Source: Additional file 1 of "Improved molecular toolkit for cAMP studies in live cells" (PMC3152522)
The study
The authors modify tools for manipulating and monitoring cAMP in live cells. One is PACα, an adenylyl cyclase activated by blue light, here (R330A mutant) fused to the red tag mCherry.

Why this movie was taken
It is a bioassay of mCherry-PACα in circus cells, dissociated from Xenopus laevis neural tubes (stage 21 embryos), in which plasma membrane blebs normally travel around the cell circumference over several minutes. Transmitted light is grey; red is mCherry, marking cells that express the construct. Four panels: top left, control cell ("WT cell") given forskolin, which stimulates endogenous adenylyl cyclases (label adds "Fsk"; 10 µM in the paper); top right, mCherry-PACα cell ("PAC cell") given 488 nm light; bottom left, PAC cell without blue light; bottom right, WT cell given 488 nm light. In the matching figure, blue light lasts one minute, at about 6 min, and is drawn in blue; exact timing in the movie is not stated. Printed clock 00:00 to 13:03, read as min:s. No scale given.

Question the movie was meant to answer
How do the membrane movements of each cell compare before and after its treatment?

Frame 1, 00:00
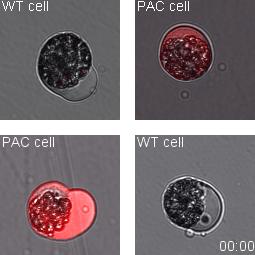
Each of these neural tube cells is a rounded embryonic cell packed with refractile yolk platelets, with a clear, yolk-free bulge or cap of cytoplasm on one side. In circus movement generally, contraction of the actomyosin cortex pressurises the cytoplasm, and fluid inflates a bleb where the membrane detaches from the cortex. Detachment advancing at one edge while actin reassembles and retracts the other would carry the bleb around the cell.

The experiment asks whether cAMP alters this cycle, raising it with forskolin through the cell's own cyclases or with blue light through PACα. In other cells, cAMP acting through PKA can restrain RhoA and myosin contractility, a plausible link to blebbing. The unlit PAC cell tests the effect of expression alone, and the lit WT cell that of light alone.

This looks like baseline: no Fsk label has appeared. The forskolin-control cell and the unlit PAC cell have large blebs, each with a sharp notch at one edge and a smoother join at the other, perhaps reflecting different leading and trailing edges. The lit-control WT cell has a broad clear crescent, and the PAC cell destined for light only a shallow cap. mCherry-PACα fills the clear cytoplasm, so the enzyme reaches the bleb. One frame cannot show whether any bleb is travelling.

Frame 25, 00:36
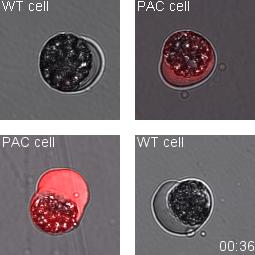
All four cells are now clearly performing circus movement before any treatment is marked, so the detachment and repair cycle is running and expressing mCherry-PACα has not stopped it. In the forskolin-control and unlit PAC cells, the bleb moves counterclockwise by up to about a quarter of the circumference. The sharp notch leads, and clear cytoplasm withdraws behind it. This supports the earlier guess: membrane is probably peeling from cortex at the notch while actin reassembles and contracts at the smoother, trailing join.

The other two go clockwise, roughly half a turn in 36 s, so direction and pace differ between cells. In the PAC cell destined for light, the top cap drains as a bulge grows at lower right and passes underneath; this may be one travelling bleb or a fresh detachment fed by the same fluid. In the lit-control WT cell, the yolk mass shifts opposite the bleb, consistent with cytoplasm being redistributed. Each cell's own baseline will matter most.

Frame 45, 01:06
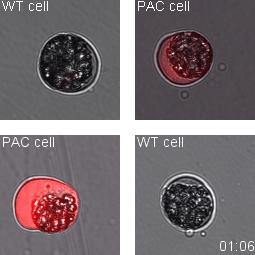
Circus movement continues untreated, but the blebs now differ in fate: some travel while others shrink. In the unlit PAC cell, the bleb swings about a quarter turn counterclockwise with its volume largely kept. The notch advances down the flank to the underside as yolk closes up to the membrane at the opposite, trailing side. A granule inside the bleb drifts the same way, so cytoplasm is probably flowing from the retracting edge into newly detached membrane.

The PAC cell destined for light carries its bleb clockwise from the underside to the flank, losing its sharp notch. The lit-control WT bleb also goes clockwise but flattens to a shallow cap as yolk spreads into the space. The forskolin-control bleb mostly thins in place to a narrow rim. There, cortex repair has probably outpaced detachment, though a bleb turning out of the focal plane would look similar. With no treatment marked, a brief lull alone cannot be taken as a cAMP effect.

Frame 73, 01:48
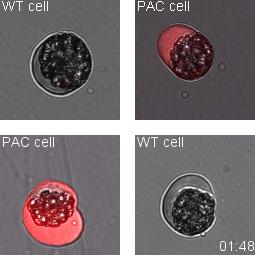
The lull at the last timepoint was only a brief pause: both cells with thinned blebs push out new bulges within about 7 s, still with no treatment marked. In the lit-control WT cell, the top cap empties as a bleb balloons underneath. It then sweeps clockwise up the flank and back to the top in about 35 s, sharp notch leading, while the yolk is displaced to the opposite side. The forskolin-control cell bulges opposite its thin rim and then spreads slightly clockwise, reversing its earlier direction. That sudden switch suggests fluid was rerouted to a newly weakened patch of cortex, rather than one bleb simply travelling.

The PAC cell destined for light regains a notch as its bleb advances clockwise over the upper flank. The unlit PAC bleb continues counterclockwise beneath the cell, probably carrying the same granule. The notch thus marks the advancing edge in either direction, supporting peeling there, while cortical repair behind it probably drives the fluid forward.

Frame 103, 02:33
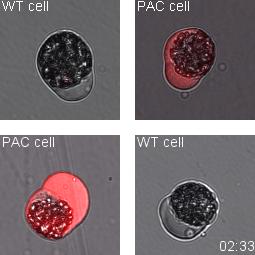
The untreated cells keep circus movement going, but a bleb's direction proves changeable even at baseline. The PAC cell destined for light holds its bleb on the upper flank for about 20 s. Cytoplasm then runs back counterclockwise and swells under the cell, reversing its earlier clockwise travel. Detachment probably stalled at the old leading edge, so pressure opened the former trailing side instead. The forskolin-control cell also pauses with a thin rim until about 02:10, when a small new bleb breaks out below and grows counterclockwise as yolk closes the old rim.

The other two hold their courses. The unlit PAC bleb advances about a third of a turn counterclockwise, keeping its volume and carrying its granule behind the notch. The lit-control WT bleb sweeps clockwise from the top to the lower flank, more than half a turn in 45 s. It flattens to a crescent midway and then reinflates, so flattening need not end a wave. Neither pauses nor reversals alone can later be read as cAMP effects.

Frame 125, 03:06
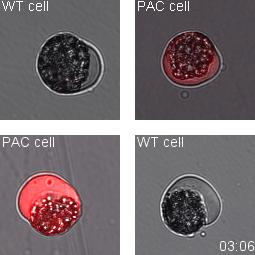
Circus movement continues in all four cells with no treatment marked, and each keeps the direction it had when last seen. The lit-control WT cell runs fastest: its sharp notch travels clockwise from the upper left flank over the top to the lower right, more than half a turn in 33 s, as the yolk is pushed to the opposite side.

The unlit PAC cell carries its large bleb counterclockwise across the top. A granule near its outer membrane stays put until about 02:49; later a granule, probably the same one, drifts toward the leading side. This weakly supports cytoplasm streaming into newly detached membrane, with slower flow near the rear.

Advance can be jerky. The forskolin-control bleb barely moves until about 02:39, bulges past its leading edge, spreads up the flank within 10 s, then slows, as if a firm cortical attachment had given way under pressure. The PAC cell destined for light closes its left rim and opens a pouch at lower right, so its reversal has become sustained counterclockwise travel.

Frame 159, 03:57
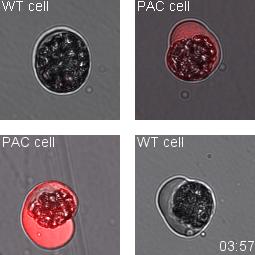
All four cells keep circling untreated, but their blebs now pass through stalls, jumps and collapses without losing direction. The PAC cell destined for light holds its bleb on the right flank from about 03:15 to 03:31. A shoulder then forms at the upper edge, and by 03:57 clear cytoplasm has filled a dome at the top, with a notch ahead of it. Pressure probably built against a firm cortical attachment until it gave way, as suggested earlier for the forskolin-control cell.

That cell jumps again: after resting on the right flank, its clear cytoplasm leaves and a bleb lifts off the top at about 03:33, roughly a quarter turn further counterclockwise. The bleb then sinks to a thin rim at the upper left by 03:57, another untreated lull.

The lit-control WT bleb nearly vanishes by 03:22, then a rim on the opposite, lower left side inflates and travels clockwise up the flank. Fluid may have crossed out of focus beneath the yolk, or a new site may have opened.

The unlit PAC cell is steadiest: its notch advances about a third of a turn counterclockwise. A granule again drifts that way until about 03:28, strengthening the case for forward cytoplasmic streaming.

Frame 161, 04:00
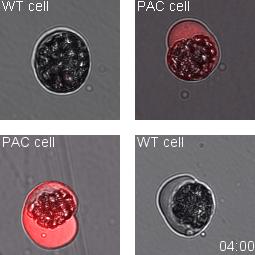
Over these three seconds the leading edges advance while the rear of each bleb hardly changes, so peeling and filling at the front probably run ahead of cortical repair behind. No treatment is marked yet. The lit-control WT cell is again fastest: its notch slides clockwise over the top as the membrane there lifts off the yolk, but the lower left margin and yolk mass barely move.

In the unlit PAC cell, the bleb swells just behind its notch on the right. Its granule moves the same way by about a twelfth of the cell's width, a distance similar to the edge's advance. Flow and front expansion at the same moment strengthen the case for cytoplasm streaming into newly detached membrane.

The PAC cell destined for light keeps widening its dome counterclockwise, so its stall is over. The forskolin-control cell shows only a slight bulge of its thin rim on the left flank, perhaps a restart.

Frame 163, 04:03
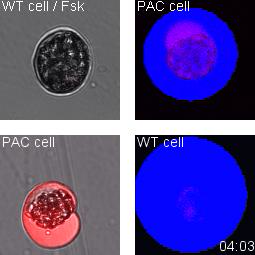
Treatment begins here, so cAMP synthesis is probably starting by two routes, though no response is visible yet. Forskolin, now labelled, must enter its cell to activate the cell's own membrane cyclases. In PACα, blue light is known to excite bound flavin and turn on cAMP production within seconds. The start at 04:03 is earlier than the figure's roughly 6 min.

In the illuminated PAC cell, mCherry-PACα still fills the upper bleb, so the enzyme is lit while the bleb is inflated. The illuminated WT cell is caught in mid-wave, its notch having just crept further clockwise; its outline is now hidden by the light, and the faint patch in its yolk region is perhaps autofluorescence.

The unlit PAC bleb keeps bulging counterclockwise behind its notch, its granule drifting the same way. The forskolin-treated cell shows only a thin upper left rim, so the suspected restart remains unconfirmed. Because its lull began before treatment, forskolin cannot explain it.

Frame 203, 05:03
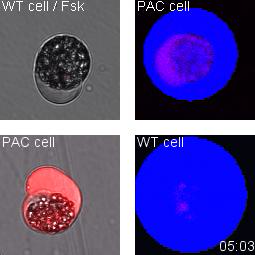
In this first minute of treatment, circus movement continues where it can be judged, so any cAMP rise has not blocked blebbing outright. The forskolin-treated cell ends its lull by 04:13: a bleb breaks through on the left flank, confirming the suspected restart, then travels counterclockwise to the underside by 05:03. Forskolin may still be entering, or cAMP may not yet be restraining contractility.

The illuminated PAC cell moves its bleb counterclockwise from the top to the left flank by about 04:43, then barely advances for 20 s. This could be an early PACα effect, but the same cell stalled for about as long before light.

The unlit PAC bleb sweeps about half a turn, keeping its volume. Its granule starts well behind the notch and catches it, strong evidence that cytoplasm streams forward into newly detached membrane. The light hides the illuminated WT bleb, but the faint yolk signal drifts by about a seventh of the cell's width toward the flank where the bleb had been by 04:40, then slightly upward. Because yolk moves opposite a bleb in this cell, its fluid has probably left the old site and is heading for the underside, so movement seems to continue under light.

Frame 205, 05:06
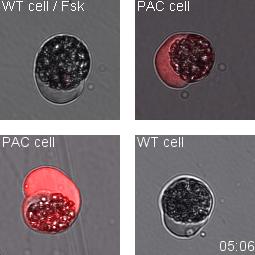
Blue light ends here after about a minute, and neither illuminated cell has lost its bleb. PACα is known to fall back to low activity soon after light stops. cAMP in the PAC cell is therefore probably near its peak and, from now on, is likely to be cleared by phosphodiesterases, though PKA's effects could outlast it.

The PAC cell, clear of the light, keeps a full mCherry-PACα-filled bleb on its left flank, with a notch on the underside. The cycle's structure is intact, but three seconds cannot show whether its slowing will last. The illuminated WT cell has carried its bleb from the top to the underside. The notch, on the left, is the leading edge if travel is still clockwise, so light alone did not abolish blebbing.

The forskolin-treated bleb edges up the right flank. The unlit PAC bleb swells just behind its notch as its granule moves outward, so both keep advancing counterclockwise.

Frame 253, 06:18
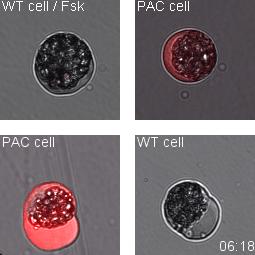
Circus movement now fails in both cells with raised cAMP synthesis while both controls keep circling, the first sign of a shared cAMP response. In the illuminated PAC cell, the bleb stays on the left flank, loses its notch by about 05:54 and shrinks to a thin crescent as the cell rounds up. The forskolin-treated bleb still advances to the lower right flank until about 05:30, then halts and sinks to a narrow rim. PKA may be lowering myosin contractility, and so pressure, while the cortex re-forms under the bleb; firmer membrane attachment is an alternative. Both cells had lulls before treatment, so persistence is the real test.

The unlit PAC bleb travels half a turn counterclockwise with its volume largely kept, so expressing the enzyme is not enough. The illuminated WT bleb makes just over one turn in 72 s, so light alone does not stop the wave. It now runs counterclockwise, opposite to its travel before the light. The left notch stays put while a new bulge breaks out on the right at about 05:07, so a clockwise front probably stalled and pressure opened the other side. One cell cannot show whether light favoured that reversal.

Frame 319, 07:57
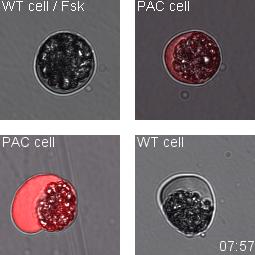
Both cells with raised cAMP synthesis stay quiet while both controls keep circling, so the arrest now passes the persistence test. Baseline lulls ended within about half a minute, but the forskolin-treated cell has not sent out a bleb since about 05:30: it becomes nearly round, with yolk close to the membrane and only a thin clear rim. The illuminated PAC cell keeps a small crescent on its left flank, slightly angular by 07:57, with no travelling notch. Its light stopped almost three minutes ago, so residual cAMP or PKA-phosphorylated targets probably outlast PACα's activity. Low cortical contractility would explain both rounded cells, though tighter membrane attachment remains possible.

The unlit PAC bleb travels about three-quarters of a turn or more counterclockwise, large throughout. The illuminated WT bleb completes a counterclockwise turn by about 07:24 and reaches the top again by 07:57. Neither the enzyme without light nor light without the enzyme causes the arrest, which points to cAMP as the shared cause.

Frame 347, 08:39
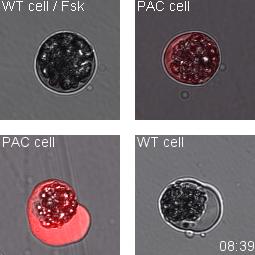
The arrest deepens slightly rather than reversing, so three and a half minutes after the light went off, the illuminated PAC cell shows no recovery. Its mCherry-PACα-filled crescent thins a little in place on the left flank, and its slight angularity never becomes a bleb. The forskolin-treated cell stays round with only a thin rim, now quiet for about three minutes. Lasting PKA phosphorylation probably keeps cortical pressure low or membrane attachment firm; these frames cannot separate the two.

The machinery stays fully competent in both controls. The illuminated WT bleb sweeps counterclockwise from the top, round the left flank and underneath to the right, about three-quarters of a turn in 42 s and at least its pre-light pace. Loose yolk platelets follow its trailing side, probably swept forward by cytoplasm squeezed from the rear. In the unlit PAC cell, the notch advances about a third of a turn, ballooning onto the lower right flank while the left side narrows more slowly.

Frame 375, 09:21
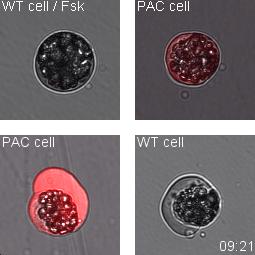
The cAMP-raised cells still lack the travelling cycle, while both controls run it at full strength. The forskolin-treated cell remains round, now quiet for nearly four minutes. The illuminated PAC cell, more than four minutes after light-off, thins its left crescent slightly further, but from about 09:03 its lower left edge lifts by a few per cent of the cell radius and stays raised. This is its first new outward movement since the arrest, so pressure may be returning or attachment loosening there. Without a notch or a clear outflow of cytoplasm, it is not yet a travelling bleb.

The unlit PAC cell shows what is missing. Its notch moves counterclockwise from the right flank over the top to the upper left, over a third of a turn, pausing between about 08:52 and 09:00 before breaking forward. The underside closes around the yolk as a granule in the bleb drifts toward the new front, again consistent with cytoplasm streaming into peeled membrane. The illuminated WT notch passes over the top and down the left to the underside, over half a turn. Its loose platelets are carried round too, so forward flow probably also operates in this cell.

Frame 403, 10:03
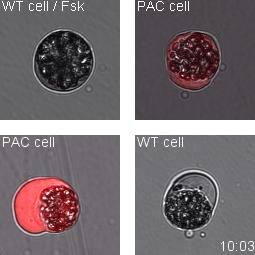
The illuminated PAC cell is blebbing again about four minutes after its light went off, while the forskolin-treated cell stays round. By 09:28 an mCherry-PACα-filled bleb has broken out of the underside, just counterclockwise of the low swelling at 09:21, its probable precursor. It enlarges until about 09:42, then broadens and flattens as the left crescent narrows, leaving a notch at the lower right. This suggests a counterclockwise start, but not yet a sustained wave.

With PACα no longer lit, phosphodiesterases and phosphatases have probably reversed the cAMP/PKA effect, letting cortical pressure rise or membrane attachment loosen. The timing fits: in mammalian cells expressing PACα, cAMP raised modestly by one minute of blue light was back to baseline four minutes later (PMC4726437). Forskolin, presumably still present, would keep the other cell's cyclases active. Recovery also makes permanent light damage unlikely.

In the unlit PAC cell, a granule emerges beside the yolk at the bleb's rear and crosses nearly to its front, travelling much farther than the notch: further strong support for forward streaming. The illuminated WT notch makes over half a counterclockwise turn, mostly by 09:55.

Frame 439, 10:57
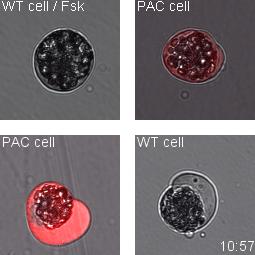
The illuminated PAC cell now turns its restart into a travelling wave, so recovery extends beyond an isolated bleb. The mCherry-PACα-filled bleb moves counterclockwise from the underside to the right flank, about a quarter turn, mostly by 10:30, while the underside closes against the yolk. A notch again leads at the upper right, but it then barely advances and the bleb stays small. Cortical pressure or membrane detachment may be only partly restored as PKA's effects fade, although pauses of this length also occurred before light. Its direction matches the one it had just before treatment.

The forskolin-treated cell sends out no bleb, now for well over five minutes, as expected if its cyclases remain stimulated.

Both controls stay vigorous. The unlit PAC notch advances over a third of a turn counterclockwise from the underside to the upper right. The illuminated WT bleb completes about one full turn in 54 s, carrying loose platelets with it. That is at least as fast as its clockwise circuits before treatment, about 67 s each, so its light exposure has left no lasting slowing.

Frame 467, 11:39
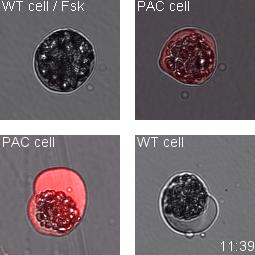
The recovered circus movement in the illuminated PAC cell outlasts its pause, so over six minutes after light-off the cell is again passing cytoplasm around its edge. The small right-flank bleb flattens by about 11:10, then mCherry-PACα-filled cytoplasm swells the upper right and spreads counterclockwise over the top, toward an angular shoulder on the left. The cap stays shallow without a sharp notch, so cortical pressure or membrane detachment is probably still below full strength, although this cell also had a shallow cap before light.

The forskolin-treated cell remains arrested, now for over six minutes. Its lower left rim thins and a slight clear notch appears on the right flank: weak cortical deformation, perhaps a precursor, but not a bleb.

Both controls continue counterclockwise. The unlit PAC notch advances over a third of a turn to the upper left while a granule streams up behind it, slowing as the front slows. The illuminated WT bleb makes about two-thirds of a turn, thinning to a crescent on the left before ballooning at lower right.

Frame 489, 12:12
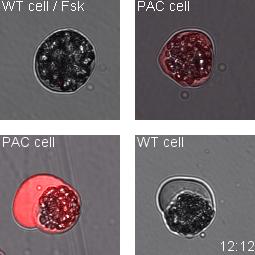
The illuminated PAC cell carries its revived circus movement only weakly onward, seven minutes after light-off. Its shallow mCherry-PACα-filled cap thins as yolk closes against the right flank, leaving most clear cytoplasm in a narrow crescent at the pointed left shoulder. That fits slow counterclockwise drainage, but no notch breaks past the shoulder. Firm attachment there, or incompletely restored pressure, may be stalling it; its pre-light pauses caution against blaming lingering PKA effects alone.

The forskolin-treated cell stays round. Its slight right-flank notch has not grown, so the possible precursor has led nowhere.

The unlit PAC cell separates front from rear: its notch advances from the first seconds, reaching the lower left after nearly a quarter turn. The granule near the trailing side holds almost still until about 11:53, some 15 s in which the front covers about a tenth of a turn, then accelerates forward as the right side closes. Peeling probably admits fluid first, with rear cortical contraction then driving the stream. The illuminated WT notch sweeps about half a counterclockwise turn in 33 s, its cycle undiminished by light.

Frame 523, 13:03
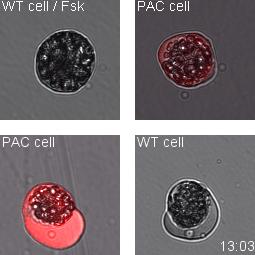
The controls end the movie with the cycle intact, while the illuminated PAC cell regains only a weak version and the forskolin-treated cell stays arrested. The PAC cell, eight minutes after light-off, fails to pass the left shoulder: its mCherry-PACα-filled crescent shifts back clockwise into a shallow upper-left cap, so the counterclockwise drainage I inferred at 12:12 did not continue. A thin rim opens at lower right by 13:03. Pressure or membrane release is probably still limited, though this cell reversed before light too. The forskolin-treated cell remains round after more than seven minutes, consistent with sustained cyclase activation.

The illuminated WT bleb lingers at the top until about 12:28, then reverses: a notch forms on the right and runs clockwise beneath the cell to the left, over half a turn by 13:03. The unlit PAC notch advances about a third of a turn counterclockwise, its granule probably streaming fastest early. With one cell per condition, the comparison supports reversible cAMP inhibition, but cannot identify the mechanism.

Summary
These yolk-filled neural tube cells perform circus movement. Pressure from actomyosin contraction probably drives cytoplasm under membrane that peels from the cortex at a sharp leading notch, while the cortex re-forms and contracts behind. Until 04:03 all four cells circled, with lulls, stalls and occasional reversals; the unlit PAC cell took about 135 s per turn and the lit-control WT cell about 67 s. The forskolin label and blue light then appeared together, the light lasting until about 05:06.

Neither treatment stopped blebbing at once. The forskolin-treated cell ended a lull at 04:13 and moved its bleb to the lower right flank, but this halted at about 05:30 and the cell stayed round to 13:03. The illuminated PAC cell slowed from about 04:43, lost its notch by 05:54 and kept only a thin crescent from 06:18. Its lower left edge lifted slightly from 09:03, a bleb broke out by 09:28 and moved about a quarter turn by 10:30; after that it carried only a shallow, faltering cap. The unlit PAC and illuminated WT cells kept circling, the WT cell reversing direction as its light ended. cAMP acting through PKA probably lowered contractility, as PKA phosphorylation of RhoA does in other cells (PMC3510439), or strengthened membrane attachment.

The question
Before treatment all four cells moved blebs round their edge (00:00–03:57). Afterwards, forskolin stopped the movement from about 05:30 to the end, and light on the PAC cell stopped it from about 06:00 until shortly after 09:00, followed by partial recovery. Between 06:18 and about 08:55, movement of the outline fell to about a fifth of its own baseline in the forskolin-treated cell and about a third in the illuminated PAC cell, but stayed at baseline or above in both controls. So neither expression nor light alone accounts for the arrest. Frames from 06:18 to 08:55 show the contrast best; 09:28–13:03 show recovery.

The movie answers the comparison clearly for these cells, but supports cAMP as the cause only partly: there is one cell per condition, cAMP is not measured, and the light hides the illuminated WT bleb between 04:03 and 05:03, when only its shifting yolk suggests continued movement.

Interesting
1. In the unlit PAC cell, a granule streams toward the notch, but from 11:39 it waits about 15 s while the front already advances about a tenth of a turn. Peeling may admit fluid before rear contraction drives it. Streaming is well supported; the order is less certain. Imaging myosin, actin and a membrane marker while tracking granules would test it.

2. Direction is not fixed: the untreated PAC cell destined for light reversed by 02:33, and the illuminated WT cell at about 05:07 and after 12:28. At 05:07 the left notch stayed still while a new bulge opened on the right, so firm attachment ahead may force a breakout behind. The reversals are clear, the cause a guess; imaging ezrin or locally weakening attachment could test it.

3. Arrest lagged stimulation by over a minute and outlasted the light by about four. In mammalian cells, cAMP raised by one minute of light on PACα was back to baseline four minutes later (PMC4726437), so the first recovery may simply follow cAMP clearance. Slowly reversed PKA phosphorylation could explain why it stayed weak, but so could the cell's own variability. In melanoma cells, cAMP and PKA instead promote contractility and blebbing (PMC13483959, a preprint), so the sign depends on cell type. Moderate confidence in timing, low in mechanism: combine a cAMP or PKA sensor with repeated light pulses, and inhibit PKA or phosphodiesterases.

